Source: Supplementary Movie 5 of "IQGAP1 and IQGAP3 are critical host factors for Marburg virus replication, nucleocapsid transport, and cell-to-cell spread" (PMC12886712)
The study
IQGAP1, IQGAP2 and IQGAP3 are scaffold proteins that regulate the actin cytoskeleton. The authors knocked them out singly or together by CRISPR/Cas9 in human hepatoma Huh-7 cells, infected the cells with Marburg virus, and tested several steps of the viral life cycle.

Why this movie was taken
Earlier work reported actin-driven transport of nucleocapsids and IQGAP1 at one end of moving ones. Movies 4 and 5 compare control cells with triple-knockout cells; from the text this one should be the triple knockout, though its caption does not say so. Cells were infected with recombinant virus expressing VP30-GFP (green, labels viral nucleocapsids) and transfected with TagRFP-actin (red, actin). Single panel, live fluorescence microscopy, 63x oil objective. The white circle and line are not explained; they probably mark one tracked particle and its path. The printed clock runs from 0 to 35.352 s over 37 frames, about 1 s apart. Scale bar 0.5 µm. Time after infection is not stated for this movie.

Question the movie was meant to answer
In cells lacking all three IQGAPs, how is actin arranged around nucleocapsids, and how do the nucleocapsids behave over time?

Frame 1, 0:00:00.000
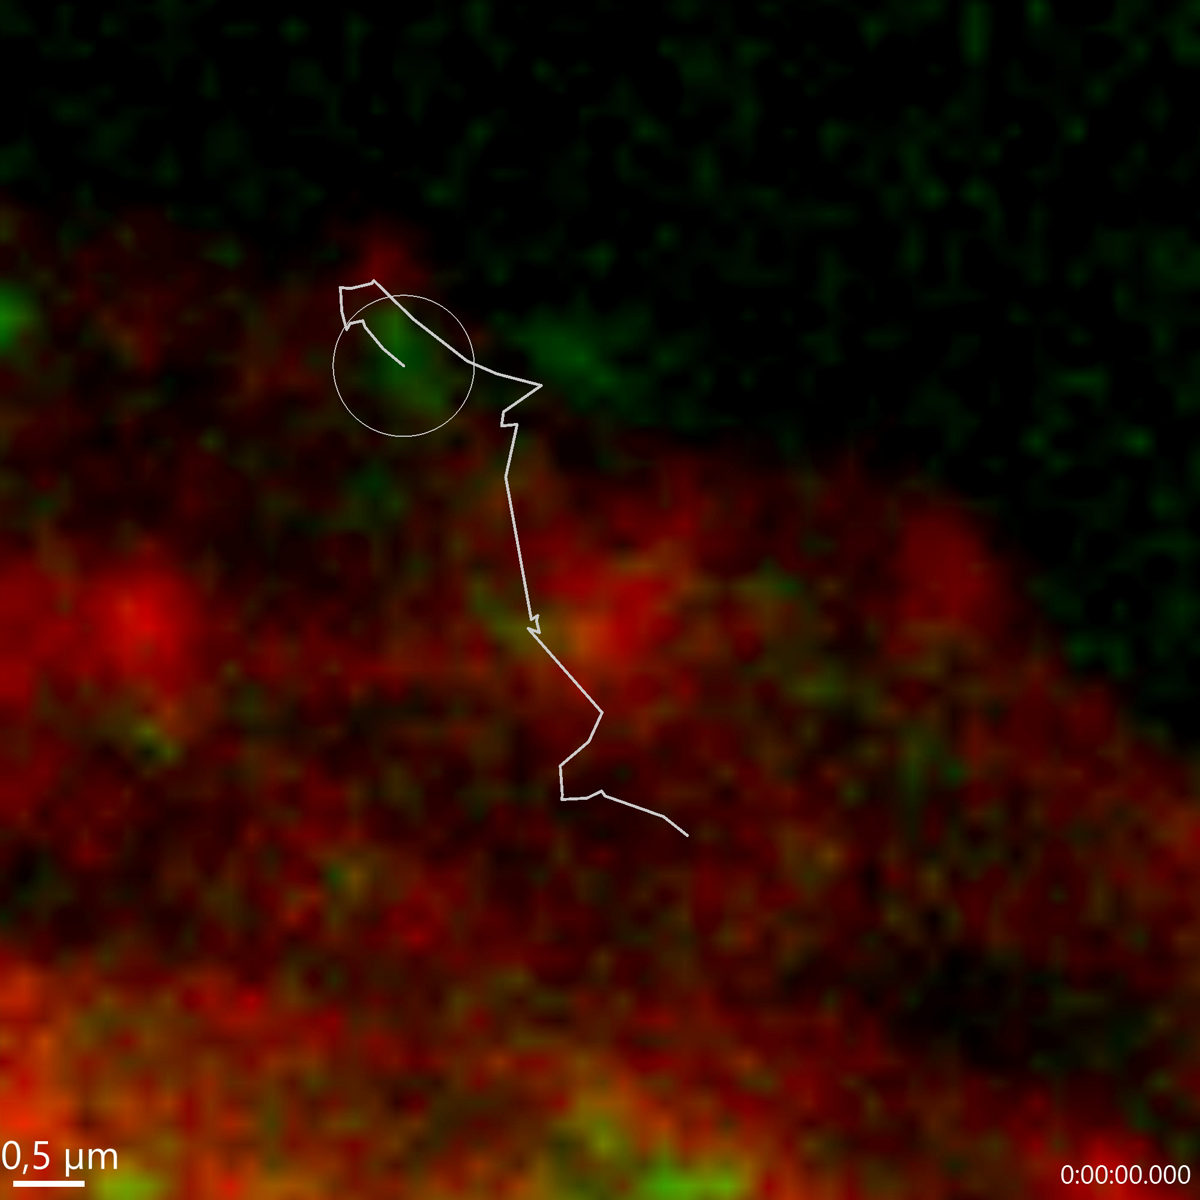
This is the edge of a living Huh-7 hepatoma cell infected with Marburg virus, probably one lacking IQGAP1, IQGAP2 and IQGAP3. Marburg nucleocapsids are rods just under a micrometre long, made of viral RNA wrapped in NP with VP30, VP35, VP24 and L. From other work, they assemble in inclusion bodies, travel on polymerizing actin to the plasma membrane, and leave by VP40-driven budding, often from filopodia. IQGAP1 has been seen at one end of moving nucleocapsids, where it might organize the actin that pushes them. The experiment asks whether that propulsion survives without these scaffolds.

At the start, the circled nucleocapsid lies just inside the cell margin as a faint VP30-GFP streak, about the right length for a single rod. A second elongated signal sits at the margin beside it, where little actin is visible. TagRFP-actin forms a diffuse, mottled cortex with a few dense patches, and I see no clear actin tail on the circled particle. Both signals strengthen deeper in the cell, probably because it is thicker there.

One frame cannot show motion, but the drawn path, if it starts at the circle, predicts a winding trip along the margin and then inward, ending nearly 4 µm away.

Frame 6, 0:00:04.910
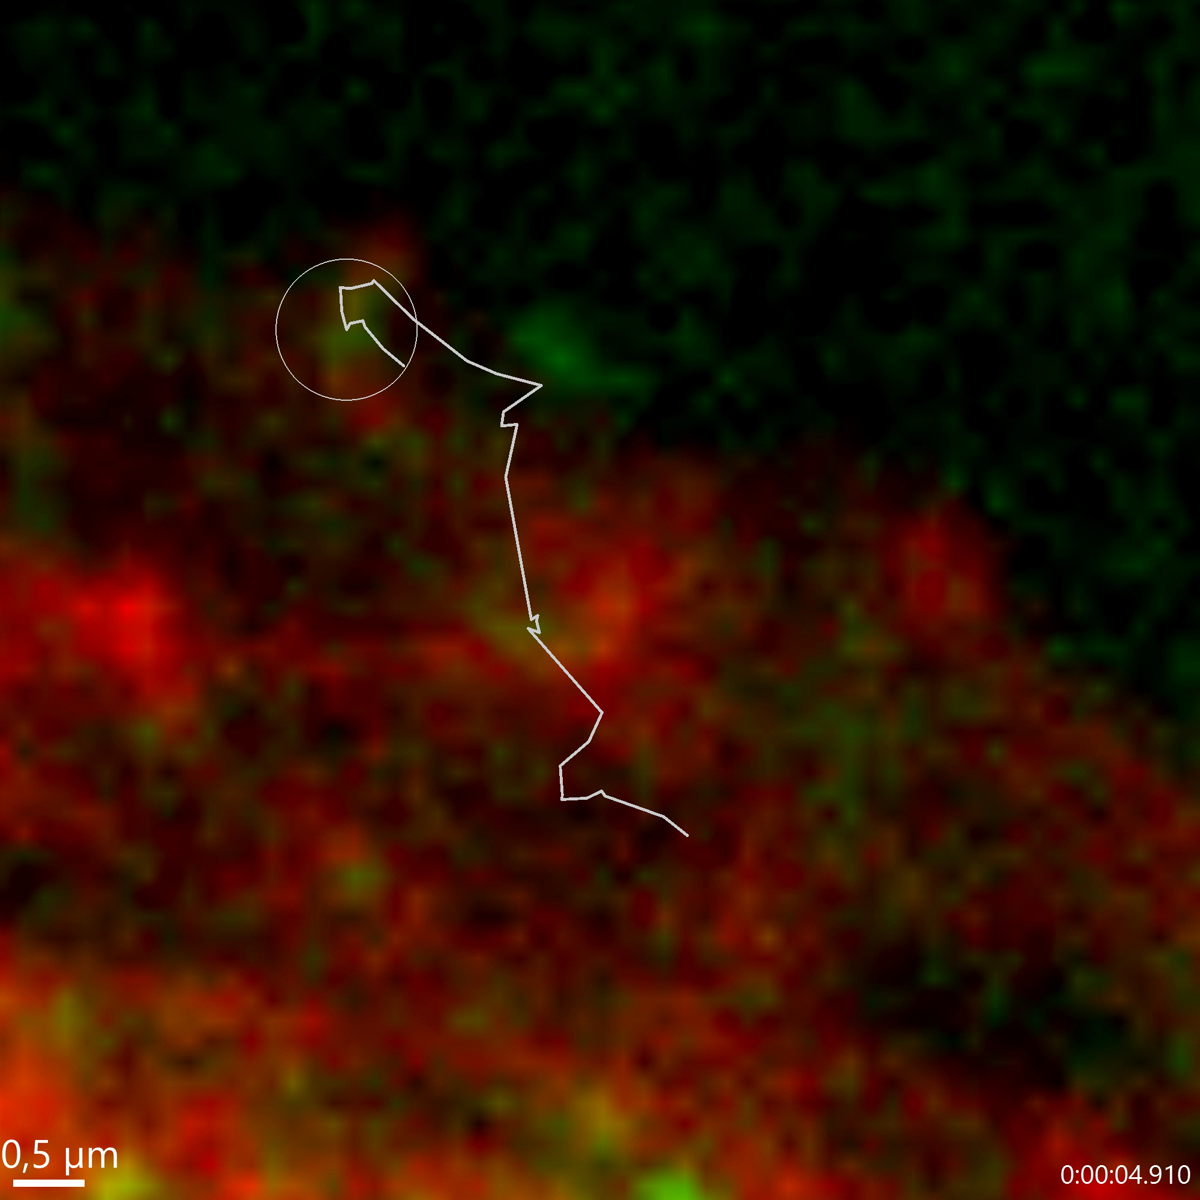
The circled nucleocapsid makes a short run toward the cell edge and then nearly stalls there, so in this cell nucleocapsids can still move without visibly sustained propulsion. The VP30-GFP streak covers about 0.4 µm in the first two seconds, roughly along its own long axis, then creeps less than 0.2 µm over the next three. The early 0.2 µm/s is within the range reported for filovirus nucleocapsids, 0.1 to 0.5 µm/s (PMC6923871). So brief a run is weak evidence of active transport, though, because diffusion or cortical flow could add to it.

TagRFP-actin shows no compact comet tail behind the particle. A faint actin patch has begun to brighten beside its trailing side, but it is still no stronger than the surrounding mottle, so it cannot yet be told from ordinary cortical fluctuation. The larger actin-rich patches deeper in the cortex stay put, which argues against whole-cell drift. The neighbouring rod at the margin also stays in place, probably held at the membrane or in a thin protrusion.

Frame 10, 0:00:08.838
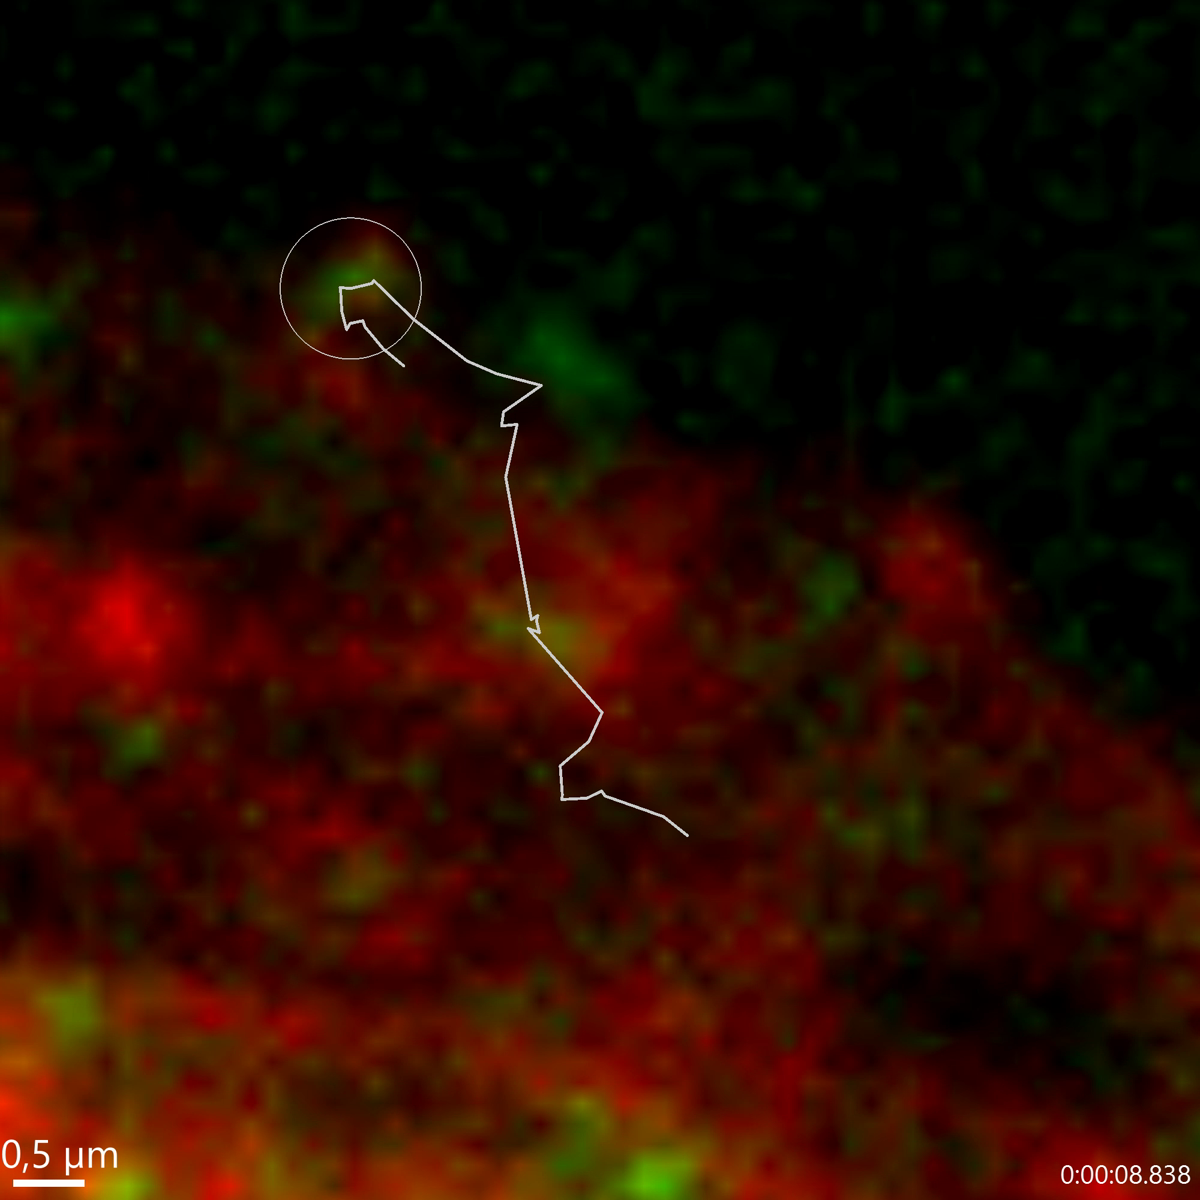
The circled nucleocapsid starts moving again, turns, and covers its last stretch to the cell margin before pausing there, while actin builds up behind it. It moves about 0.3 µm outward between 4.9 and 6.9 s, at roughly 0.15 µm/s, then shifts only about 0.1 µm over the next two seconds. During the pause the rod swings round by some 45°, as if it had met dense cortex or the membrane and been deflected.

TagRFP-actin just inside the particle, on its trailing side, has risen from about half to nearly 0.9 of the average deeper in the cell, whereas the small marginal bulge ahead of it has changed little. New filaments behind the rod are what a push toward the edge would produce, but the actin forms a diffuse cloud rather than a compact tail. The cortex could also be rearranging on its own where the particle happens to be.

The neighbouring rod at the margin and the VP30-GFP signal beside the central actin patch hold their places, so this displacement belongs to the tracked particle. Nothing shows budding.

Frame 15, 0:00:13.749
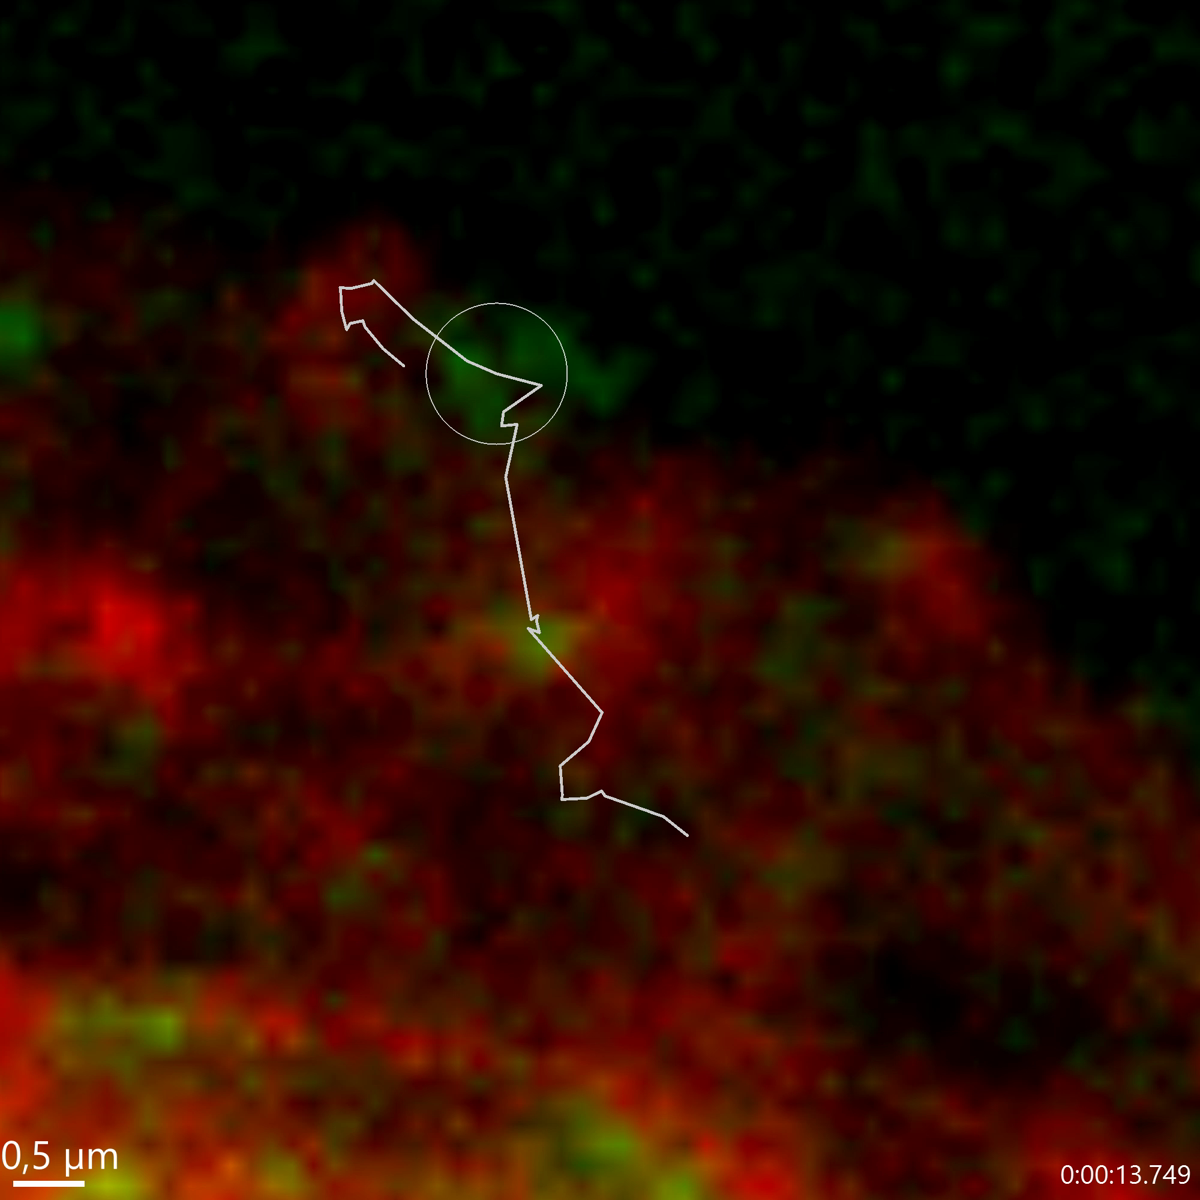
The nucleocapsid reverses and makes a fast, directed run out of an actin-rich spot, so it can still move at full speed in this cell, probably without any IQGAP. It lingers in the marginal bulge until about 10.8 s, then covers 0.8 µm along the margin in two seconds, about 0.4 µm/s, and slows to under 0.2 µm/s in the third. That speed matches the 0.41 µm/s reported for Marburg nucleocapsids in the cytoplasm (PMC6923871). The earlier pause was therefore a stopover, not capture for budding.

TagRFP-actin in and just inside the bulge peaks as the particle leaves, at more than twice its starting level on the inner side, and it lies at the rod's rear. Cortex elsewhere changes far less over the same time. Local polymerization that launched the rod is the simplest reading, and pulsing actin tails have been described behind Ebola nucleocapsid-like structures (PMC7407605). The actin stays where it formed instead of travelling as a compact tail, so the push itself is inferred.

The rod slows beside the neighbouring marginal rod, with about 0.6 µm between their centres. Deeper in the cell a second, broader VP30-GFP signal has moved about 1 µm since 6.9 s, so the tracked nucleocapsid is probably not the only mobile one.

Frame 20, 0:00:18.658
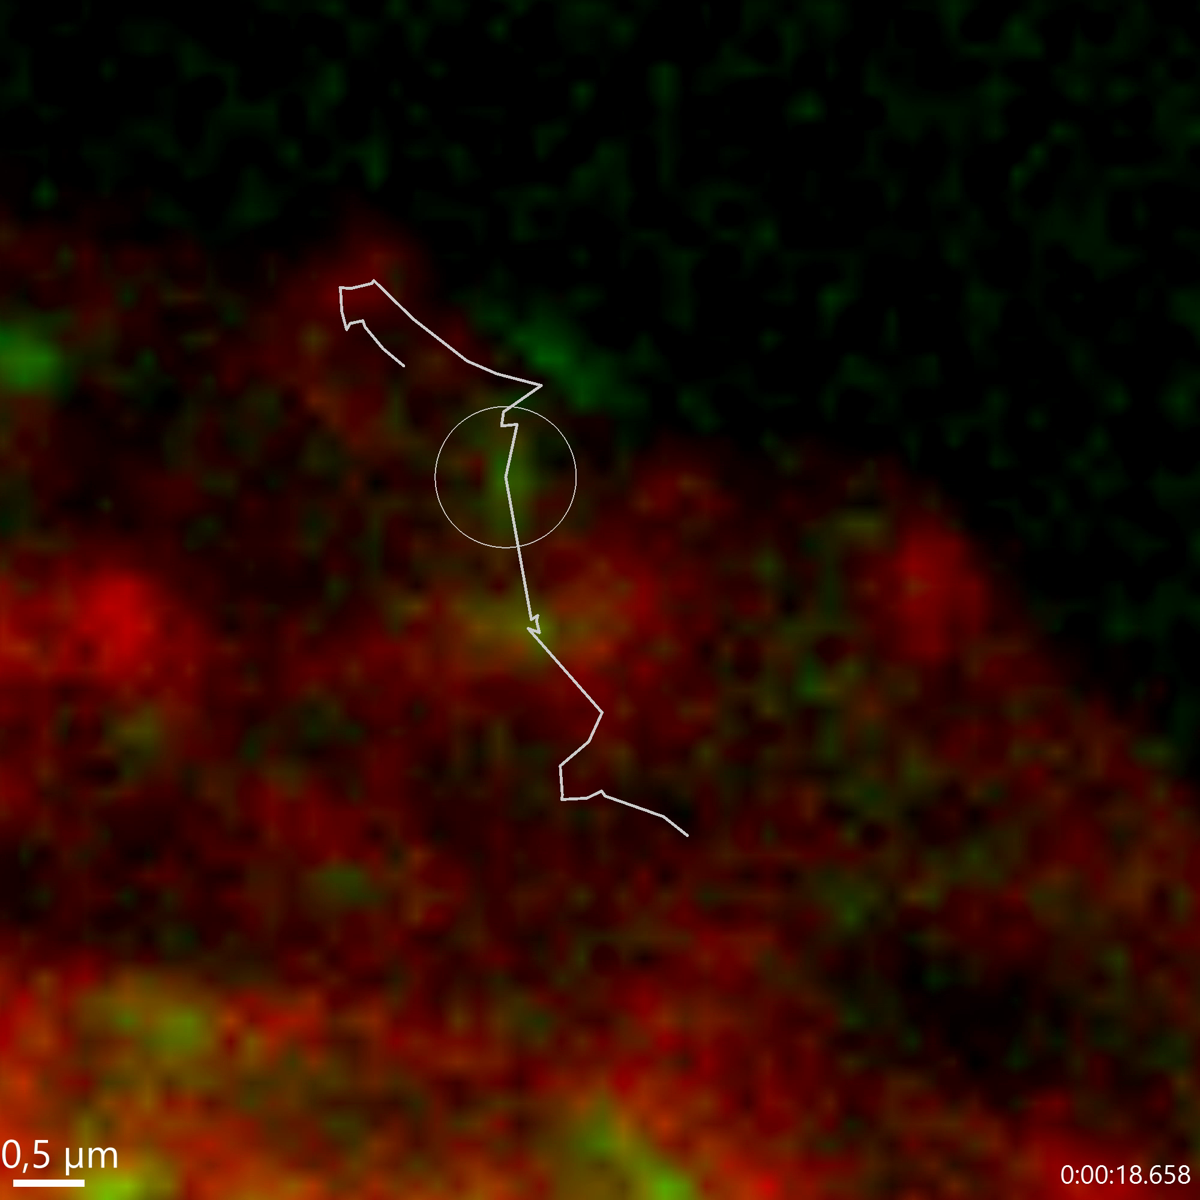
The nucleocapsid stops short of its neighbour at the margin, swings away from it and heads into the cell, so reaching the edge has not committed it to exit. The two rods stay 0.6 to 0.7 µm apart and can be seen as separate streaks throughout, so they neither pass nor join, and the tracked particle's identity is fairly secure. The tracking circle's brief excursion toward the neighbour at 14.7 s reflects their closeness rather than movement of the rod. The rod itself advances about 0.75 µm in five seconds, roughly 0.15 µm/s.

Over these steps the streak lies within about 15° of its inward heading, which fits a push from one end. TagRFP-actin is sparse around the rod and no compact tail is resolved, but the strip of margin it left now holds about twice as much actin as before it came. This could be a diffuse trail of filaments made behind it, or cortex filling in after it. The neighbour remains at the margin and the larger actin patches barely shift, which argues against bulk retrograde flow carrying everything inward.

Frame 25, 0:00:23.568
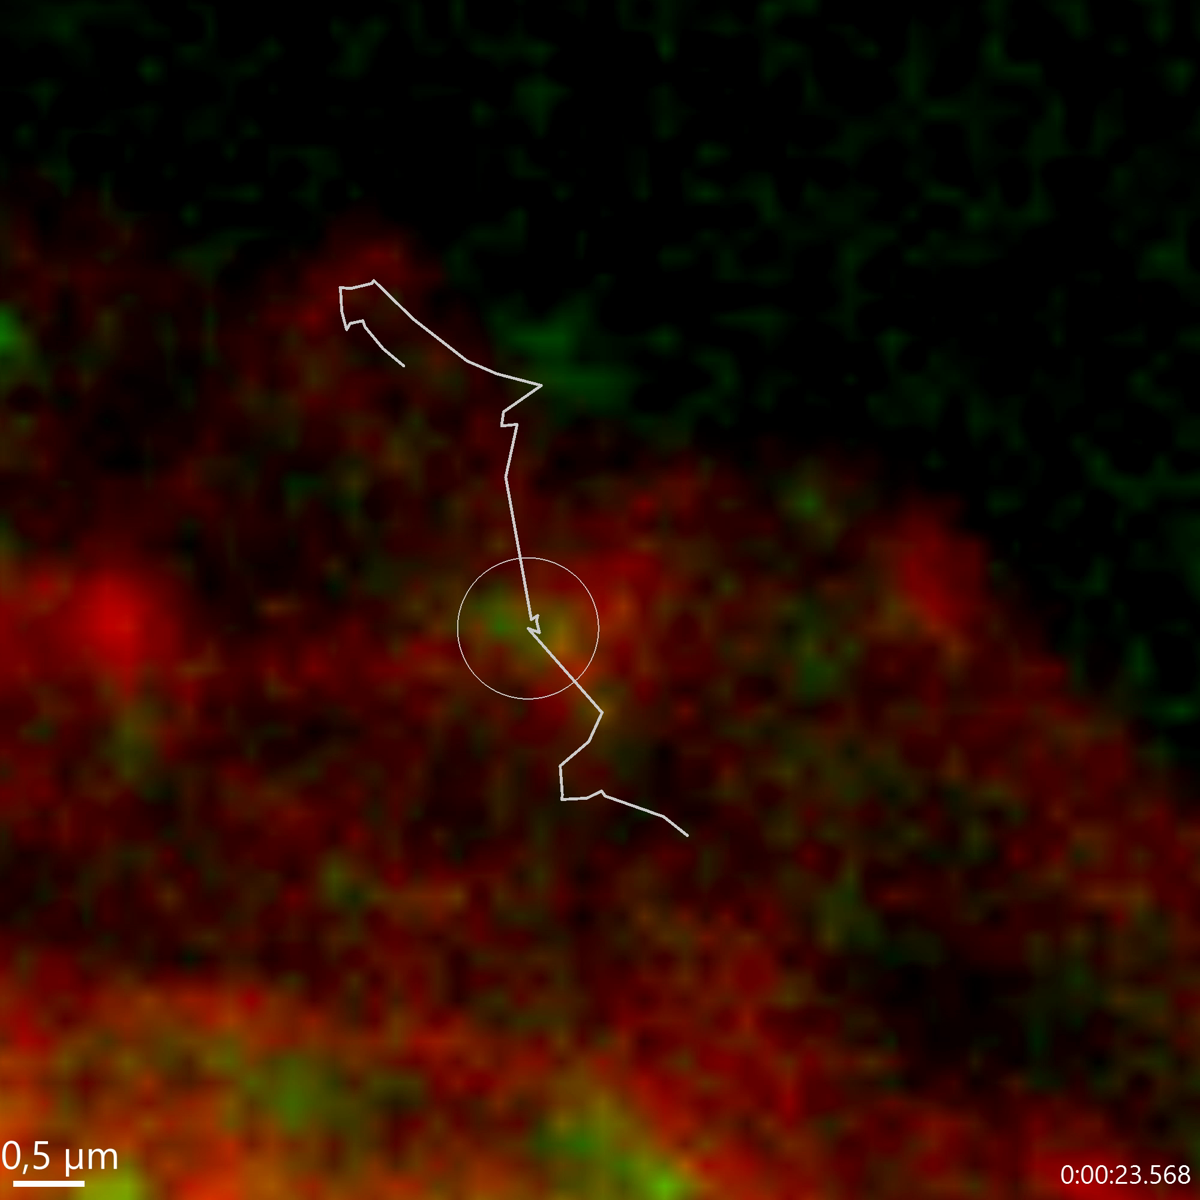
The nucleocapsid travels steadily inward, meets another nucleocapsid that was already beside the central actin patch, and appears to pass it. Its VP30-GFP streak is still visible between its old place and the patch at 19.6 and 20.6 s, merges with the resident signal by 21.6 s, and a fainter streak emerges on the inner side by 23.6 s. That is about 1.7 µm in 4.9 s, or 0.35 µm/s, within the range reported for Marburg nucleocapsids in the cytoplasm (PMC6923871). The tracking circle jumps 1 µm in one second because it switches early to the brighter resident signal, so no unusually fast motor is needed.

The VP30-GFP signal beside the patch roughly doubles while the two overlap, as expected when a second nucleocapsid arrives. The resident could have left in place of the newcomer, but a single continuous inward path is simpler. The rod lies along its heading on the way in, as before.

The actin patch was there beforehand and lies to one side of the meeting point. TagRFP-actin rises only slightly along the stretch from the margin, and within the dense patch a separate tail could not be distinguished, so the force behind this run stays unresolved.

